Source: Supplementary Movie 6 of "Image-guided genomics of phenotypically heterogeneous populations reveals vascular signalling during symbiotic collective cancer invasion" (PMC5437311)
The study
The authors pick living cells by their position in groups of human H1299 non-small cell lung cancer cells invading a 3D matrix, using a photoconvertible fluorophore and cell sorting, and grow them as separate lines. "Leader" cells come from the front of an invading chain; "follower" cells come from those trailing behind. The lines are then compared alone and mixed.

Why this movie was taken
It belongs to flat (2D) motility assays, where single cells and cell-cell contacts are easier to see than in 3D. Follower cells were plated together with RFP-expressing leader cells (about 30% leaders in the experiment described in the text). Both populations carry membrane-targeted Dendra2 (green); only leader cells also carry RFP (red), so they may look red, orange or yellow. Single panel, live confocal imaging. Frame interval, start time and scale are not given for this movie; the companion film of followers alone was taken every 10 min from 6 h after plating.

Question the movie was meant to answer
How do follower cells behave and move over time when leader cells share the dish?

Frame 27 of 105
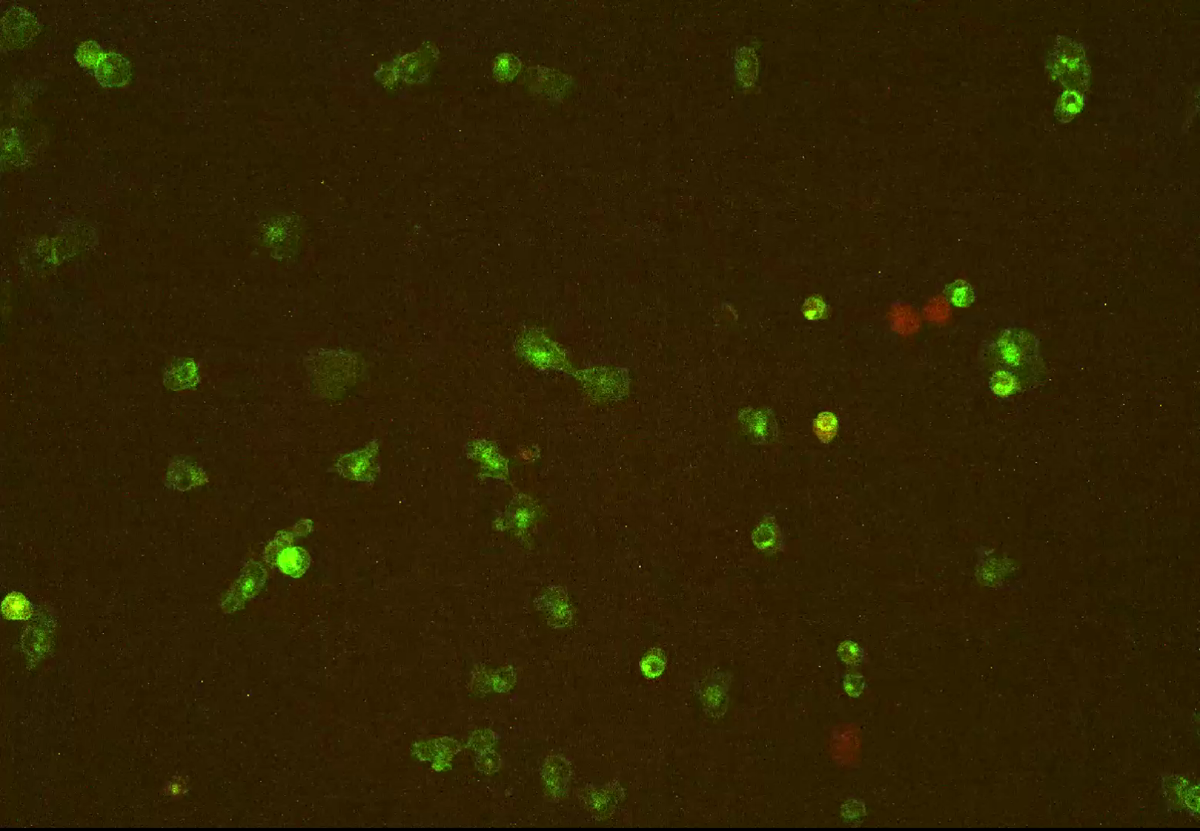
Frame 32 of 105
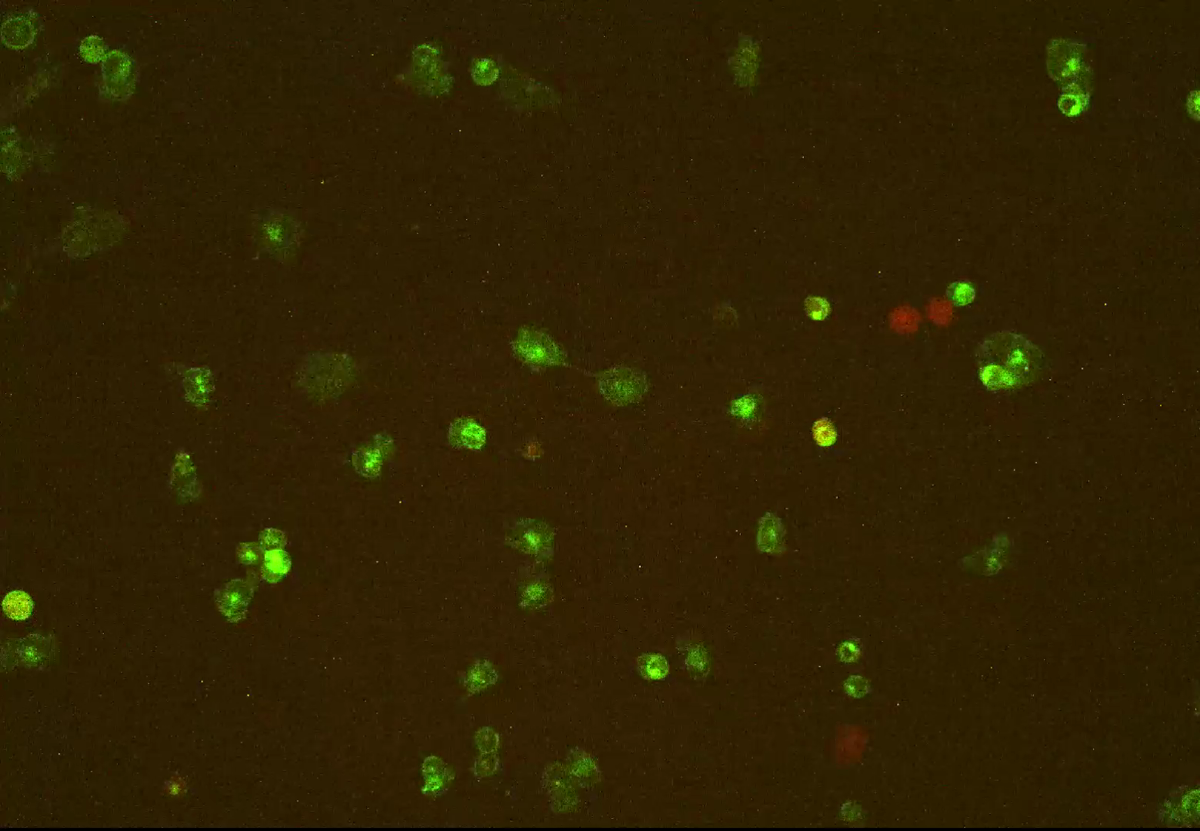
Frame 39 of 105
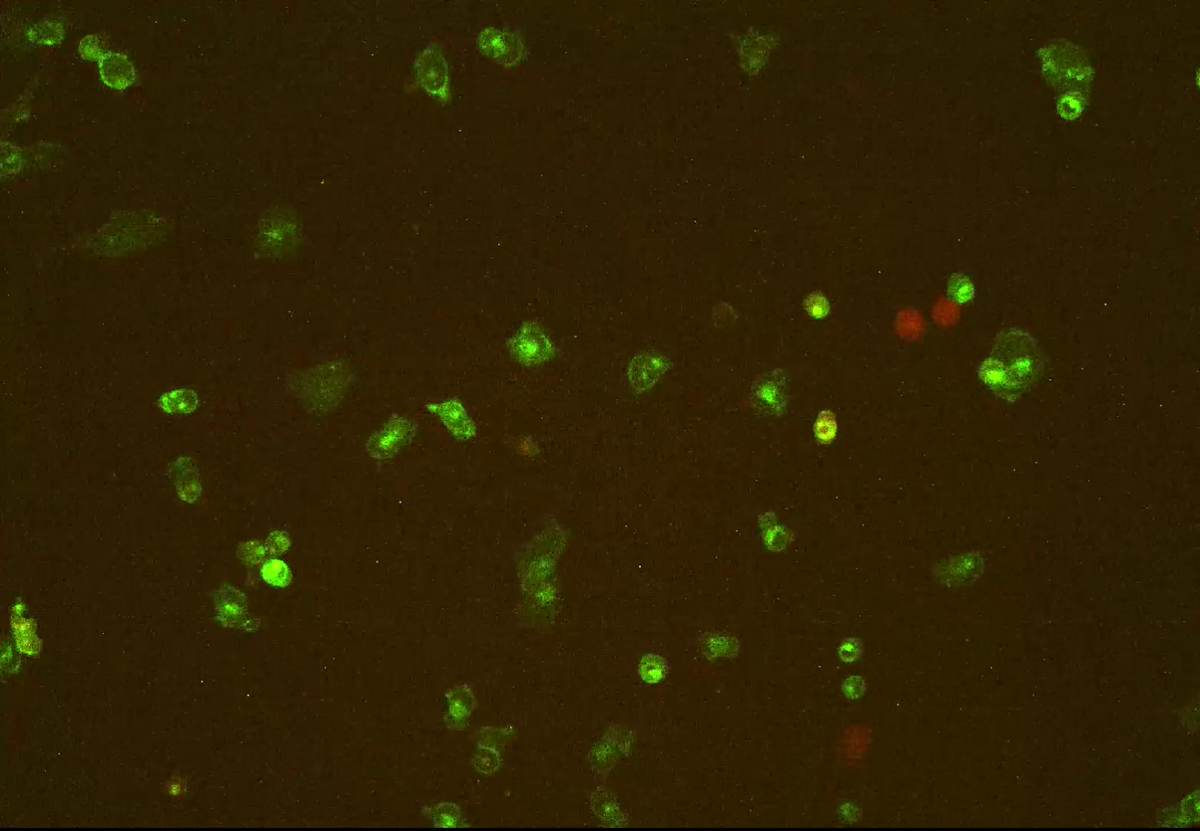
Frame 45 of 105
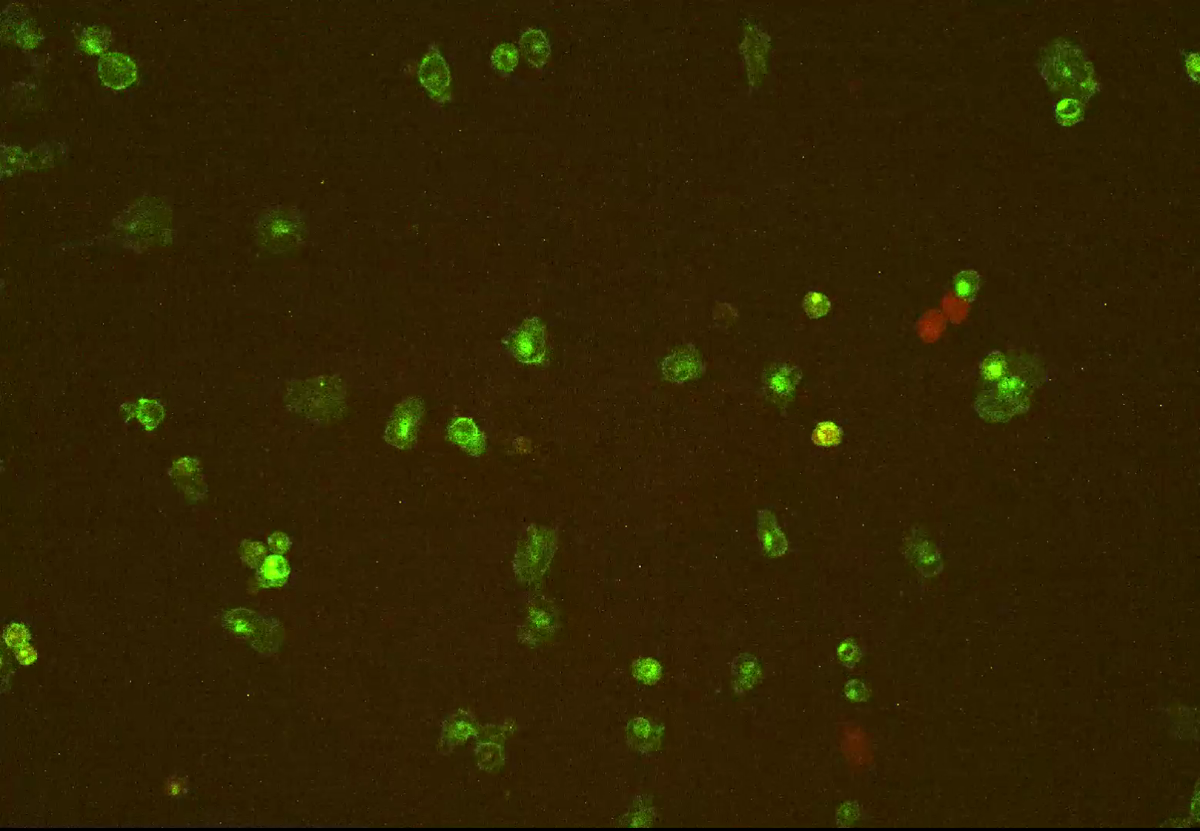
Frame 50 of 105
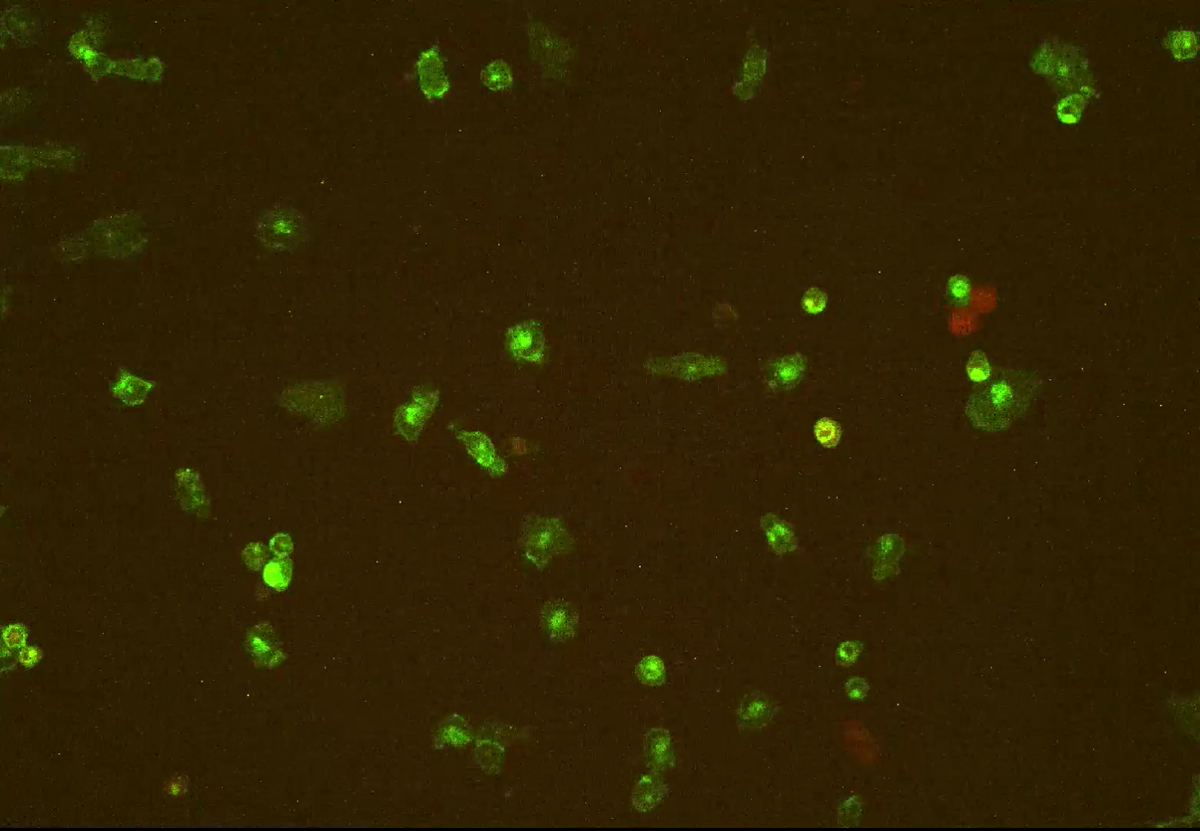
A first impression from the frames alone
Probable sisters stay small and round for about fifty frames, then switch together to long spindles and move as a pair. Seen: the two similar bodies that replace the cluster's upper round cell by frame 32 stay small, round and side by side to about frame 77. They join at frame 78, become lobed by 81 and a long spindle pair by 84. These seem to be the cells that later advance together at frames 99-105; the notes describe these episodes without linking them. Most other daughters here flatten within a few frames. Inference: a delayed adhesion or polarity switch shared by sisters, contact triggering spreading, or late completion of a troubled division. The shared waist could be a persistent cytokinetic bridge rather than an adhesive junction, which would also explain why it does not break.

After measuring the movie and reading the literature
Two sister cells wait hours, then spread together
After one cell divides messily, its two daughters stay small and barely spread for about seven hours (if frames are 10 minutes apart), then within about half an hour to an hour both stretch into a linked spindle pair that moves off together; this was one pair of two slow pairs seen, so it shows what can happen and not a rule.

Not tested here: the cause. The movie has no nuclear, midbody or adhesion marker, and the red-label test of this pair is not decisive.

A round cell beside a very bright neighbour divides at frames 26-32. The division is messy: a necked sphere, a three-lobed chain, a blebbing mass, then two small bodies. The same bodies become the spindle pair seen at the end; no other cell enters before the tip meets a larger cell at 102-105.

Until frame 76 both daughters stay small, with only brief lobes and flaps. The left elongates at 77, they touch at 78, the right polarises at 81-82. Joint length rises from 76 pixels to 166 by frame 84 and 246 by 101. They stay one connected object through 101 and the rear cell is drawn forward. One frame in six is a repeat, so the wait is 42 distinct frames, about seven hours at an assumed ten minutes each.

The paper describes leader cells that bleb into more than two apparent daughters and resolve to two, and spindle-shaped leaders in 2D. In the same field a yellow, RFP-positive pair and a yellow single cell also stay round and later become spindles. Pair A is redder than most matched cells: 1-3 of 13-16 others equal it while small. Yet it is far below the yellow cells, 0.30 against 0.47 and 0.66. Followers in co-culture can also divide unstably. Leader identity is therefore inferred.

The joint switch is seen in one of two slow pairs. The yellow sisters spread at 59-61 and 76-77, so a shared timer is not general. The second of these events coincides with pair A's switch, which leaves a culture-time effect possible. Contact is a poor sole trigger: pair A's bodies were close or touching earlier without result. A persistent division bridge is not supported, since a dark gap opens at 68 and near 74-77, but a finer thread cannot be excluded.

Followers filmed alone gave spindles in none of seven divisions, but one of the seven pairs stayed compact to the end of the film and two more were slow. Delay alone is therefore not a leader trait. Published integrin tension two hours after plating also speaks against slow adhesion in leaders.

The event and lineage are real. Its likely parts are published; the nearest outside study reports faster, unequal sister respreading under Ras. What remains is a modest lead from two pairs.

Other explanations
1. Ordinary slow-spreading follower sisters (about 30%). For: 1 of 7 follower pairs stays compact to the film's end, and pair A is only mildly red. Against: 0 of 7 became spindles. 
2. Persistent cytokinetic bridge coordinating the pair (about 15%). For: the sisters never drift apart; a waist lasts 82-101. Against: dark gap at 68 and 74-77; strongest signal across it is 6.6 above background at 68 (background sd about 1.5), but 12-52 in the other frames, partly blur. A thread below resolution is not excluded, and the waist may be a new contact. 
3. Contact triggers spreading (about 20%, can combine). For: B's second sister enlarges as it meets its sister at 76-77. Against: A's left body elongates at 77 before visible contact; the bodies were close or touching at 57-72 without switching; C spread before touching a neighbour at 90. 
4. Culture-time or field-wide change (about 30%, can combine). For: three events, pair A (77-82), B's second sister (76-77), C (85-86), fall within about ten frames, and elongated objects rise only after about 85. Against: B's first sister switched at 59-61. 
5. Timer shared by sisters (about 7%). 1 of 2 pairs against: B's sisters differ by about 15 distinct frames.

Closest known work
PMC5437311 (source, opened): same cells; unstable division and spindle leaders reported; how long daughters take to spread, and whether sisters switch together, is not. PMC7614879 (opened, passages): measures post-mitotic respreading in MCF10A; Ras speeds it and makes sisters respread unequally. Same topic; differs in cell type, minute scale and acceleration instead of delay. What is left as new is only the hours-long wait followed by a spindle switch, in 2 pairs. PMC10104879 (abstract only): mitotic cells do not spread. PMC10165398 (abstract only): rounding on adhesion loss. PMC7093428, PMC5991406, PMC12562065 (abstracts only): leader/follower follow-ups. Searches on bridge-linked sisters and sister correlation gave no match.

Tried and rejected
Swapped cell: rejected by near-consecutive strips. Repeated frames as cause: repeats exist but the events span distinct frames. RFP by colour: global subtraction gave 0.4-0.54 in the spindle; local background lowers it to 0.29-0.39, so not decisive. Segmentation: bodies touch the bright cell before about 53, and the watershed merges or splits the pair after 82, so those rows were not used for sister timing. Shared sister timer as a rule: 1 of 2 pairs contradicts it. 'Most other daughters flatten within a few frames': of four greener divisions checked by eye in the main movie, one spreads about 4 distinct frames after cleavage, two seem to within a few (one cut by the crop, one at the edge), one stays compact until about 60 after cleaving at 50-51; in Movie 5, 3 of 7 are not quick. These timings are by eye and were chosen by me, not an exhaustive list. Some boxes in a check were misplaced and gave nothing.

